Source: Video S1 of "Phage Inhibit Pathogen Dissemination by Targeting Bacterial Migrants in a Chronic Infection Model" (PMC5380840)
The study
The authors grow the bacterium Pseudomonas aeruginosa without shaking in SCFM2, a synthetic medium modelled on cystic fibrosis sputum (it contains mucin, DNA and lipids), follow it by confocal microscopy, and test how bacteriophage affect it.

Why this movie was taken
It is the untreated (no phage) time-lapse. Wild-type strain PAO1 expressing mCherry was left for 4 h in SCFM2, then imaged. The frames are 3D renderings of computed surfaces, not raw fluorescence. Colour is assigned by object volume: red, larger than 5 µm³ (called aggregates); green, 5 µm³ or smaller (about one to five cells, called dispersed). Single panel, a box seen obliquely; stacks in these experiments were about 135 by 135 µm and 60 µm deep from the coverslip. One stack every 30 min; the printed clock runs from 0 to about 22 h, although the caption says 15 h. Whether clock zero is the start of imaging or of culture is not stated. Scale bar 20 µm.

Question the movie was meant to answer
Without phage, how do the amount, size and position of the red and green objects change over time, if at all?

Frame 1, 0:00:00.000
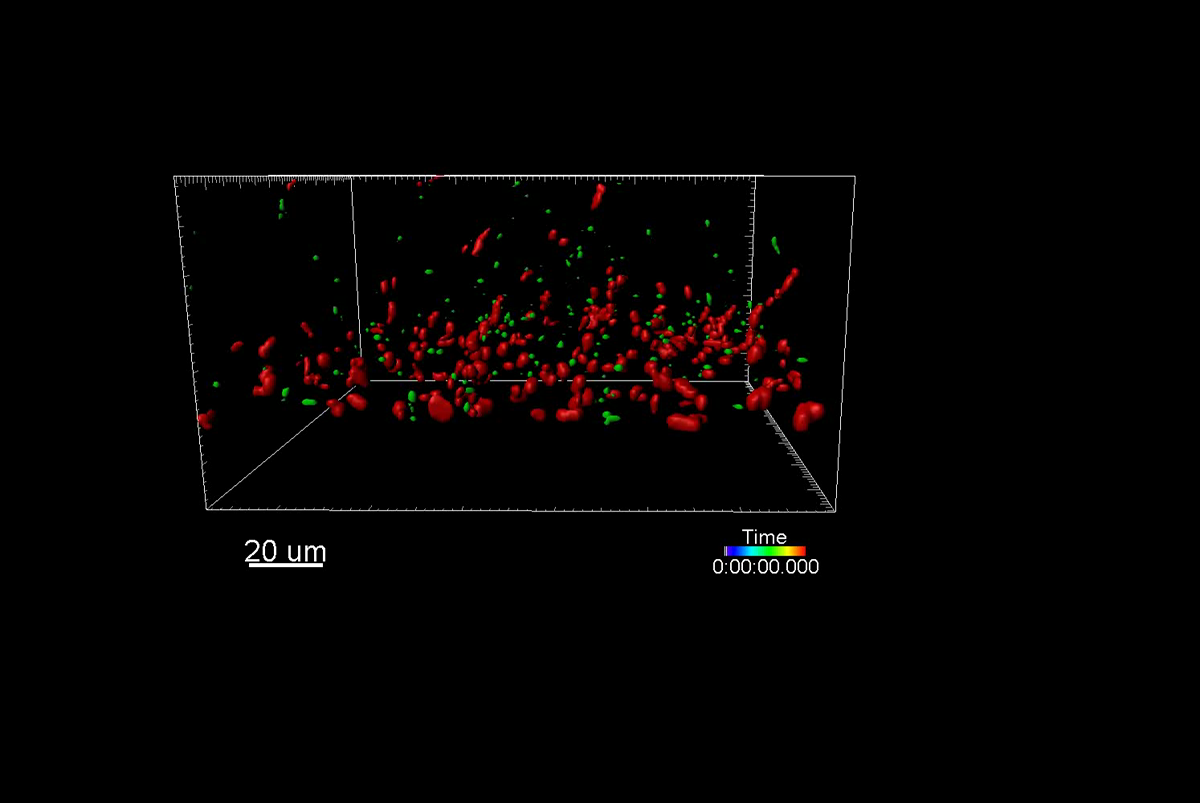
*Pseudomonas aeruginosa* is growing unshaken in a sputum-like gel, where each mCherry-labelled cell can divide, swim, stick to neighbours or become trapped among mucin and DNA. Work in polymer-rich media suggests two routes to an aggregate: daughters stay together after division, or separate cells are bridged by polymers or pushed together by depletion forces. Dispersed cells can join aggregates or be shed from them. The study asks how phage alters this balance; this untreated run shows what the population does alone.

After its undisturbed start, the population is already mixed. Many small aggregates, mostly compact or short and rod-like, lie among numerous dispersed objects of a few cells at most. Both are concentrated in a loose layer in the lower half of the volume and thin out above it, perhaps through settling or attachment to mucin. The layer seems to sit above the box floor, though the oblique view makes height uncertain. A few aggregates are elongated, and one string of them rises out of the layer, consistent with daughters held end to end or cells lined up along a polymer strand. Most aggregates remain separate, leaving ample open space to grow into. One time point cannot distinguish clonal growth from collision.

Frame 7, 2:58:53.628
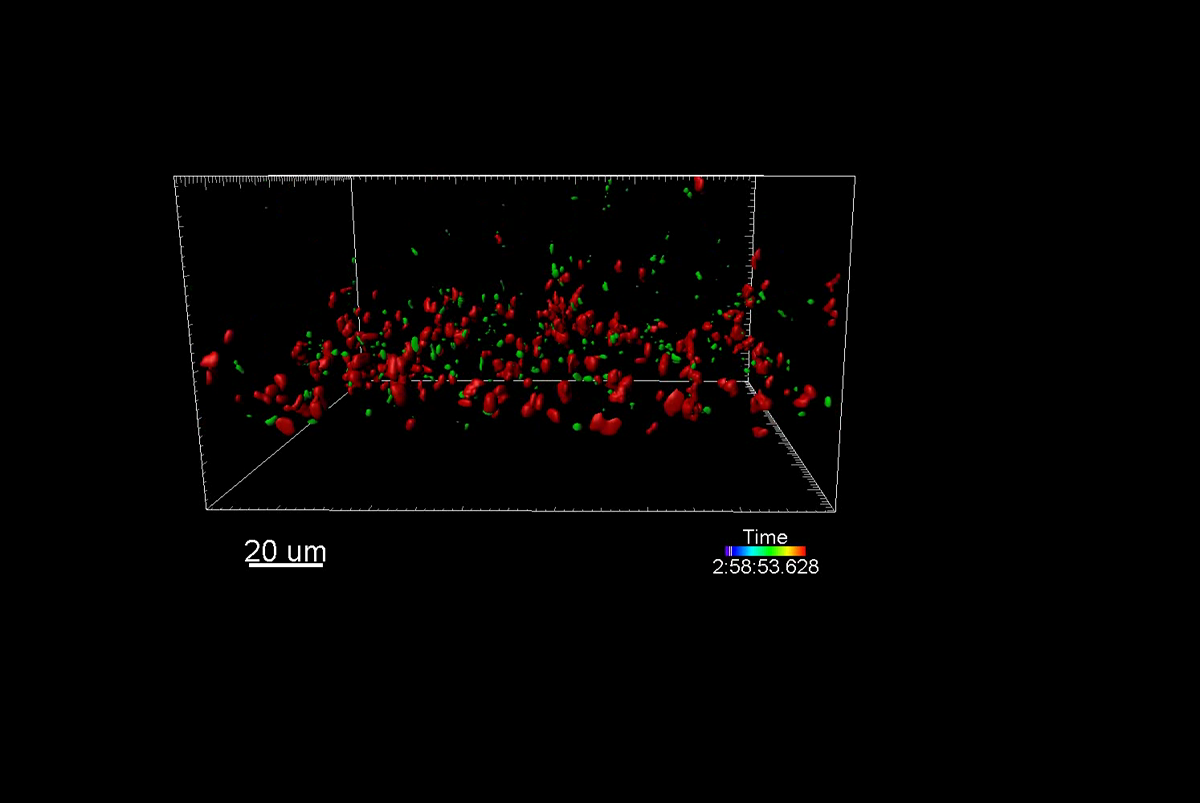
The population turns over without building up: after three hours the aggregates are still small and separate, in the same loose layer. Few clusters can be matched from one half-hour stack to the next; a large one low at one edge, roughly in place from about 0:29 to 1:59, is an exception. The string that rose from the layer is gone within half an hour, and a loose group high in the gel at about 0:29 is absent by 0:59, so many aggregates are probably drifting or rearranging rather than fixed in place.

Both classes thin out and then recover. Dispersed objects fall to about a third by 0:59, and aggregates also lose roughly 30% of their total visible area by 1:29; by about 2:30 both are back near their starting level. Because the aggregates lose area too, capture of dispersed cells cannot be the main explanation. A similar dip in the phage-treated companion movie, which carries the same clock, favours a shared cause, such as cells settling or swimming out of view after handling, or a change in detection. PAO1 can double about every 30 min in exponential liquid culture (PMC10382557), so the lack of clear net gain suggests slower growth here or that daughters leave the volume.

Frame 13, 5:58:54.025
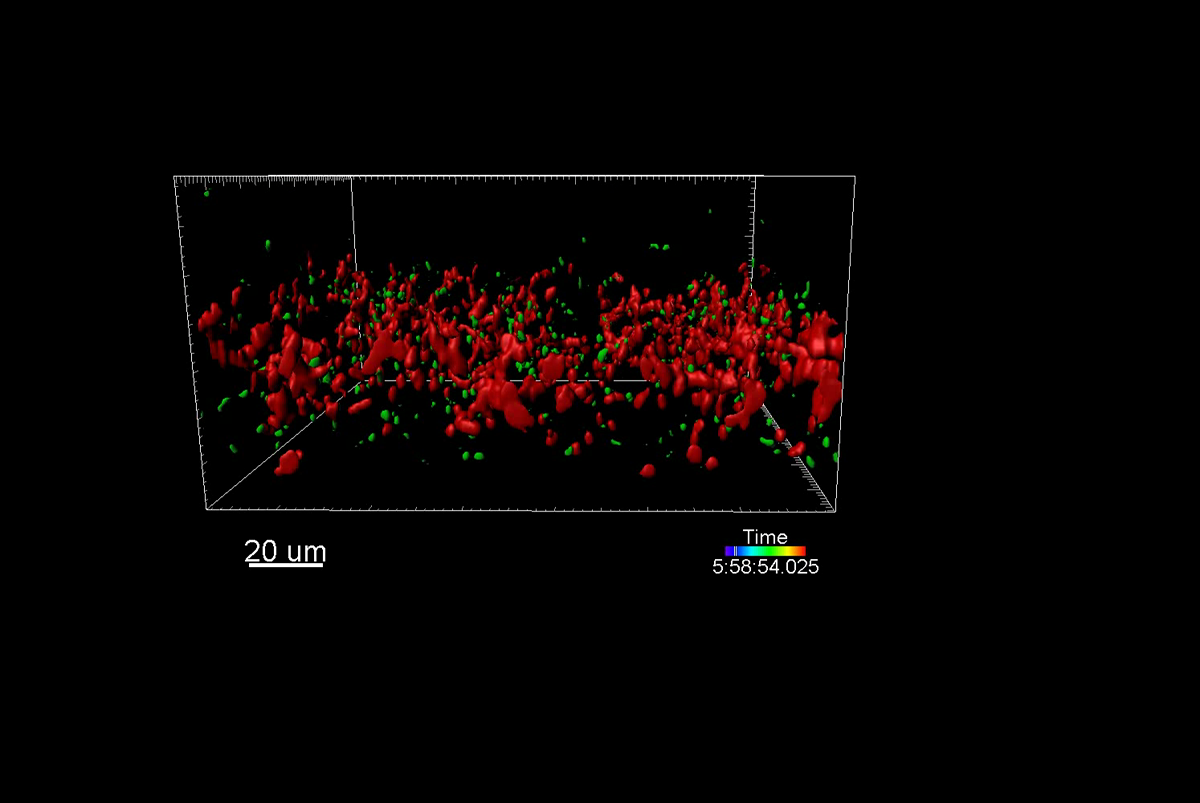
The population shifts abruptly from scattered small clusters to crowded, partly joined aggregates, but only in the last half hour. Until about 5:29 it keeps fluctuating: dispersed objects are especially numerous near 4 h, and a larger cluster at one edge at 3:29 is gone by 3:59, so early gains do not last. Not everything moves, though: one small aggregate low in the layer keeps its place from about 4:29, so some clusters are already attached or trapped. By 5:59 the aggregates cover more than twice the area they did at 5:29, and several irregular masses stretch roughly 10 to 20 µm, while dispersed cells remain around them.

One round of division in 30 min, close to the fastest reported for PAO1 in liquid culture (PMC10382557), could at most about double the biomass; the jump looks larger. Division probably contributes, but neighbouring clusters may also have touched and merged, or aggregates drifted in from outside the volume. Brighter mCherry or a looser surface threshold could also fuse close neighbours.

The whole field, including the stationary aggregate, also sits about 7 to 8 µm lower at 5:59, so the layer's apparent downward spread is a shift of focus or gel, not growth. Measured from that aggregate, the layer has thickened modestly upward, leaving the gel above nearly empty.

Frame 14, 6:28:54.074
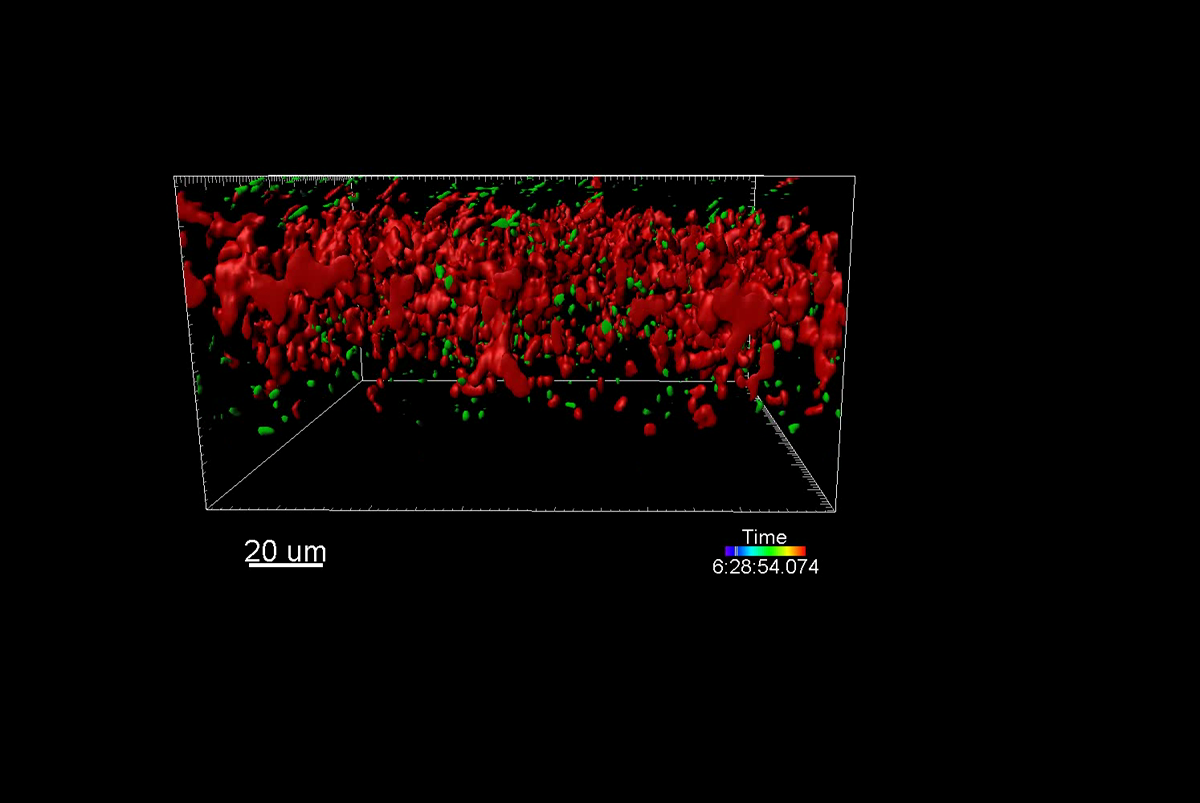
The masses that appeared at 5:59 persist, and the layer packs in around and above them, with total aggregate area up by about 80%. The branched central mass keeps its shape, as do a small aggregate and a pair of dispersed objects near it, and all of them sit about 7 to 8 µm higher with little sideways movement. That returns the small aggregate to its height at 5:29, so the lift reverses the drop seen at 5:59 and is not growth. The phage-treated companion, on the same clock, shifts by a similar distance the other way in this half hour, which points to microscope focus rather than swimming or a moving gel. Several clusters are now clearly held in place.

Apart from that lift, aggregates fill former gaps, the layer reaches higher above the stationary aggregate than before, and several clusters join into broader masses, which look like flat sheets where the near side of the volume slices them. Dispersed cells are similar in number but a smaller share of the population. Division of trapped cells, with daughters pressing into neighbours, probably drives this, helped by capture of dispersed cells. The flattened, parallel objects near the top are newly arrived: the lift moved the view deeper, so it could not have brought them in. Their shared direction suggests cells drifting during the scan.

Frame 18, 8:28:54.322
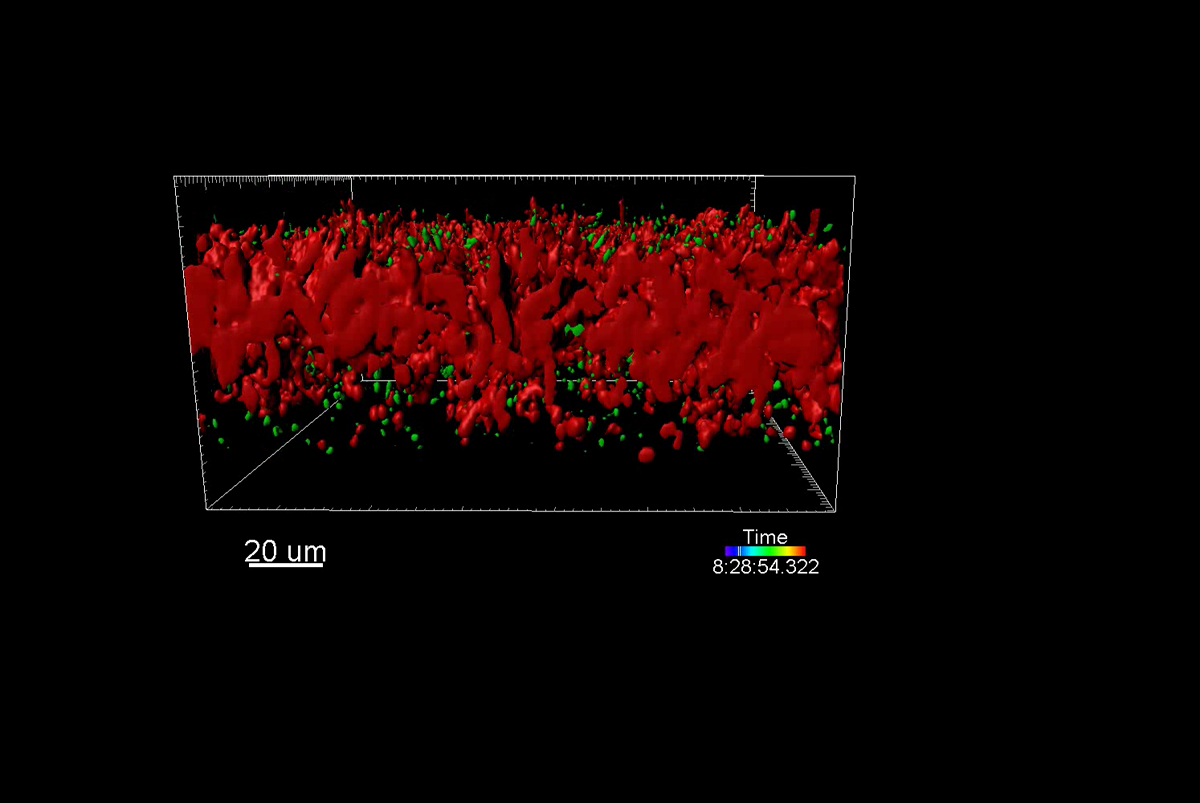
The aggregates thicken and fuse into a connected network, mostly in the first hour (by about 7:29); afterwards the same columns and bridges reshape only slowly. Measured from the small stationary aggregate below them, the layer stops getting taller after about 6:59, so the later change is mainly sideways, as gaps close between columns. That anchoring suggests that daughters now stay with their parents and grow into neighbouring clusters, probably held by the polymers of the medium or by secreted matrix, though capture of dispersed cells could contribute. The slowing may mean that oxygen or nutrients are becoming limiting, but the dense near side also hides growth behind it.

Dispersed cells persist along the upper surface and in the sparse fringe below, so the population has not become wholly aggregated; they may be shed cells or ones not yet captured. The columns' vertical stretch may partly be axial blur.

The central mass and its neighbouring dispersed pair sink together, undoing about half of the earlier lift by 6:59 and about three quarters by 7:29, then hold nearly level. This movement again fits focus drift and says nothing about growth.

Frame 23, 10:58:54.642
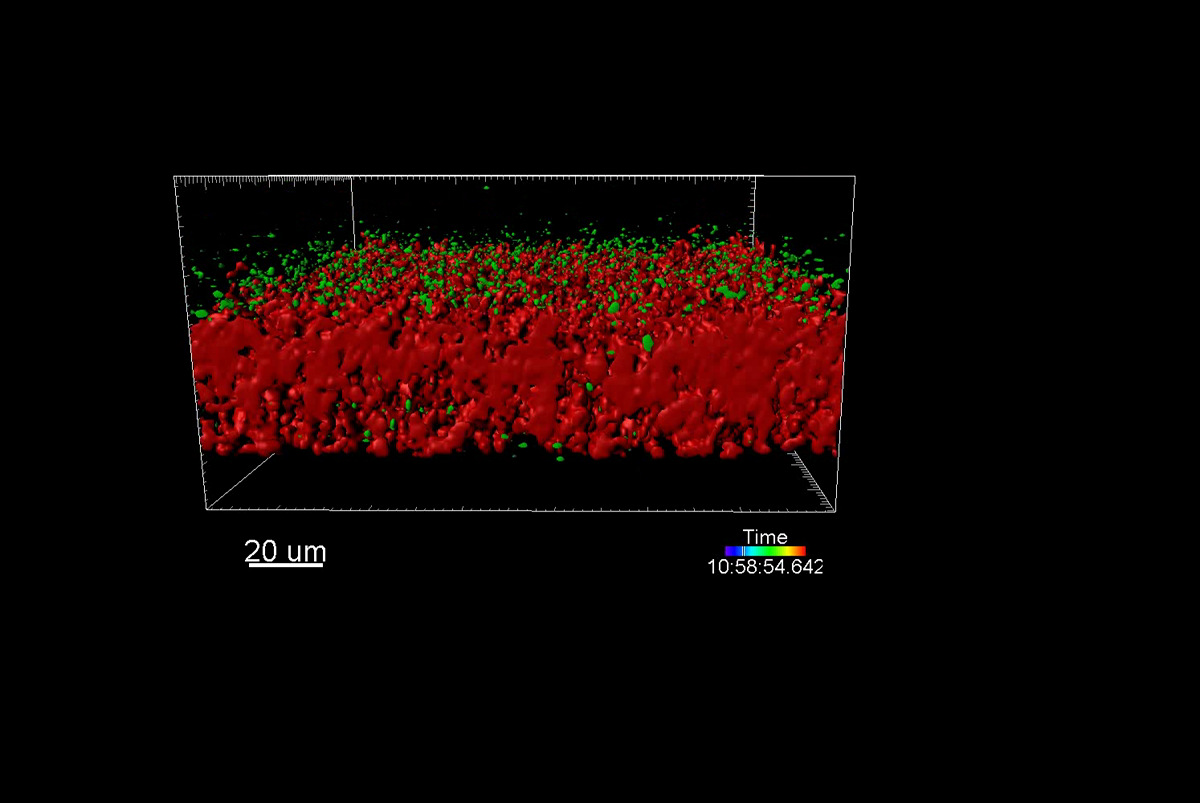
Until about 10:29 the network stays anchored and grows slowly. The same branched columns remain recognisable from stack to stack, while small aggregates fill the sparse fringe beneath them. Growth has therefore slowed but not stopped, probably as trapped cells divide and capture dispersed neighbours.

By 10:59 the population looks reorganised. The columns have gone, and a more granular, closely packed layer fills the fringe down to roughly the same lower limit. At the near side its top is about 13 to 16 µm lower, and dispersed objects, about twice as many as at 10:29, lie over and above it. Cells may have been released from the upper network: in other work PAO1 aggregates break up into single cells when carbon, nitrogen or oxygen runs short (PMC2677461). The gel may instead have settled and broken the columns apart.

However, losing every landmark within one stack could also mean a shifted field or changed detection, with dim upper aggregates rendered as fragments. The phage-treated companion moves by a few micrometres in the same half hour but keeps its clusters and shows no burst of dispersed cells, so a small focus shift shared by both wells would not by itself explain the change here. Whether the dispersed layer persists will help distinguish these.

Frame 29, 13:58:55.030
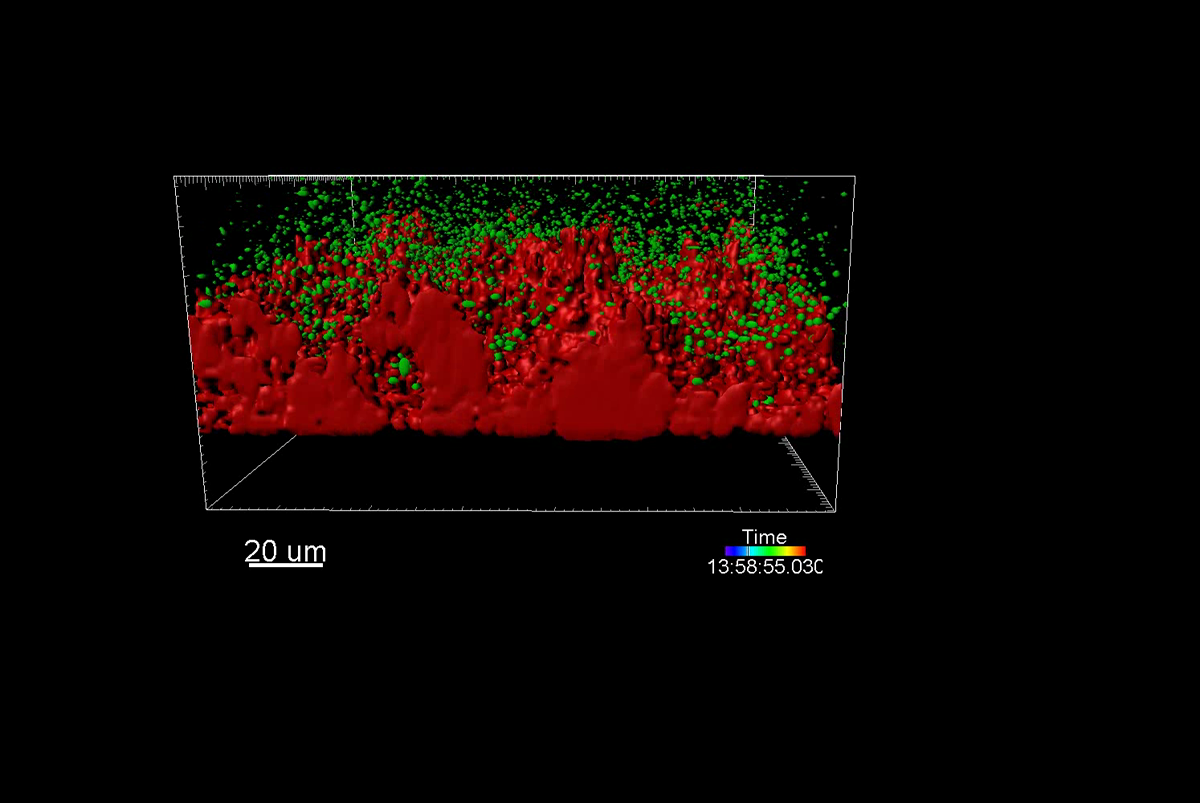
The population now builds large anchored aggregates while keeping a substantial dispersed fraction. By 11:28 another abrupt rearrangement has replaced the packed layer with small granular aggregates and taller columns, and dispersed objects roughly double again and reach the top of the volume; a change that fast fits swimming, shedding or a shifted field better than division alone. Focus probably moved too, because the phage-treated companion rises several micrometres in the same half hour, but its dispersed cells show no such surge. Here the dispersed layer persists to 13:59, so it was not a one-stack artefact, though its origin remains unclear.

From about 12:00 the same columns can be followed as small clusters at the near side thicken and fuse, mainly by 13:29, into broad mounds tens of micrometres across. The merged area on the near face grows more than tenfold while the total visible aggregate area grows by less than a fifth, so much of the change is gaps closing between existing clusters. Daughters held in polymer or matrix probably drive this, though brighter mCherry could merge neighbouring surfaces and the near face slices the mounds flat. Dispersed cells remain in the gaps between them, so capture is incomplete.

The mounds share a flat, stable base about 15 µm above the box floor, at the level of the lowest early clusters. It is probably the coverslip, with each stack starting inside the glass.

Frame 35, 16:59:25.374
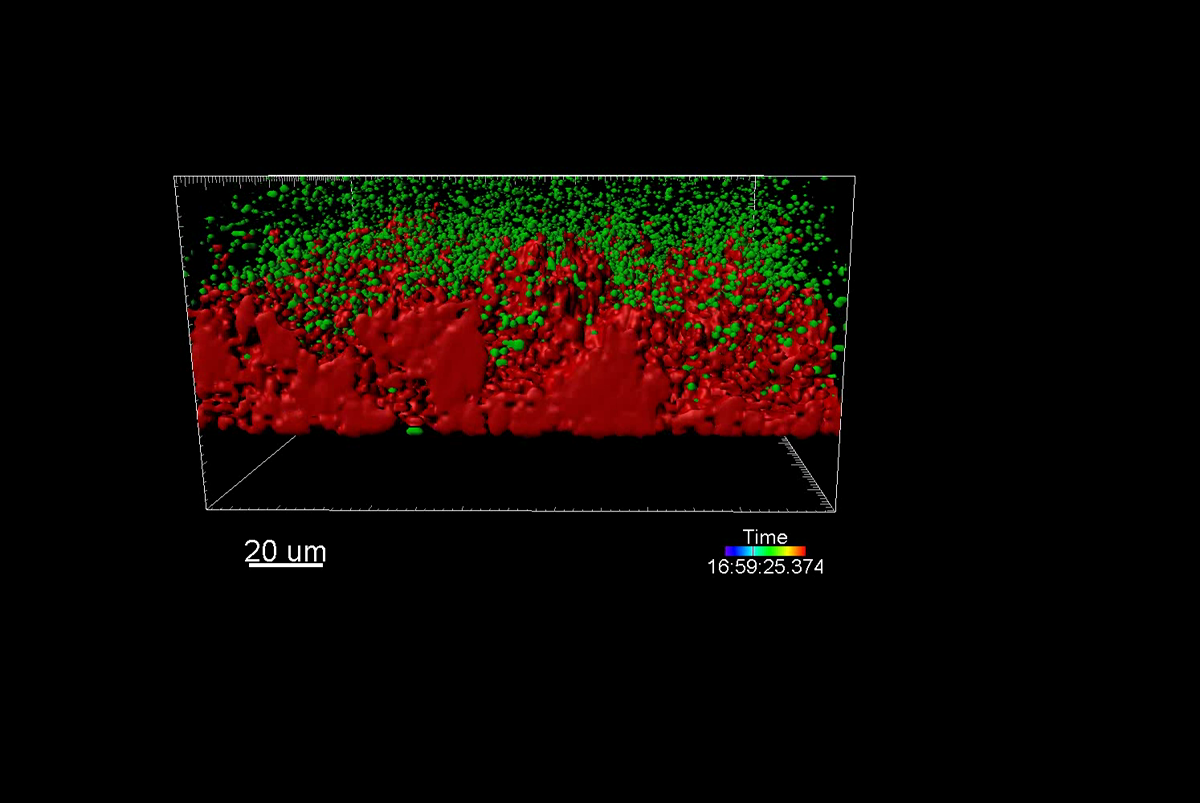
The large aggregates stop gaining ground and begin to shrink, while the dispersed population above them grows. The mounds hold until about 15:29, then retreat: by 16:59 their merged near face is about a quarter to a third smaller than at 13:59, their edges are more notched, and the tallest central columns are a few micrometres lower and more broken. They stay anchored on the same base. Over the same period dispersed objects crowd in above and between the peaks; they cover about three quarters more area there, and roughly a third more can be told apart.

Shedding from the upper surface would explain both the eroded peaks and the extra dispersed cells, and in other work PAO1 aggregates disperse when nutrients or oxygen run out (PMC2677461). No cell is seen leaving, however. Dispersed cells could also be dividing or swimming in, growth in the mounds may simply have slowed, and weaker signal above the dense layer could split columns into small objects.

At 14:58 the mounds are labelled as dispersed and a scatter of small objects as aggregates while all keep their shapes, so this is a classification error, not mass dispersal.

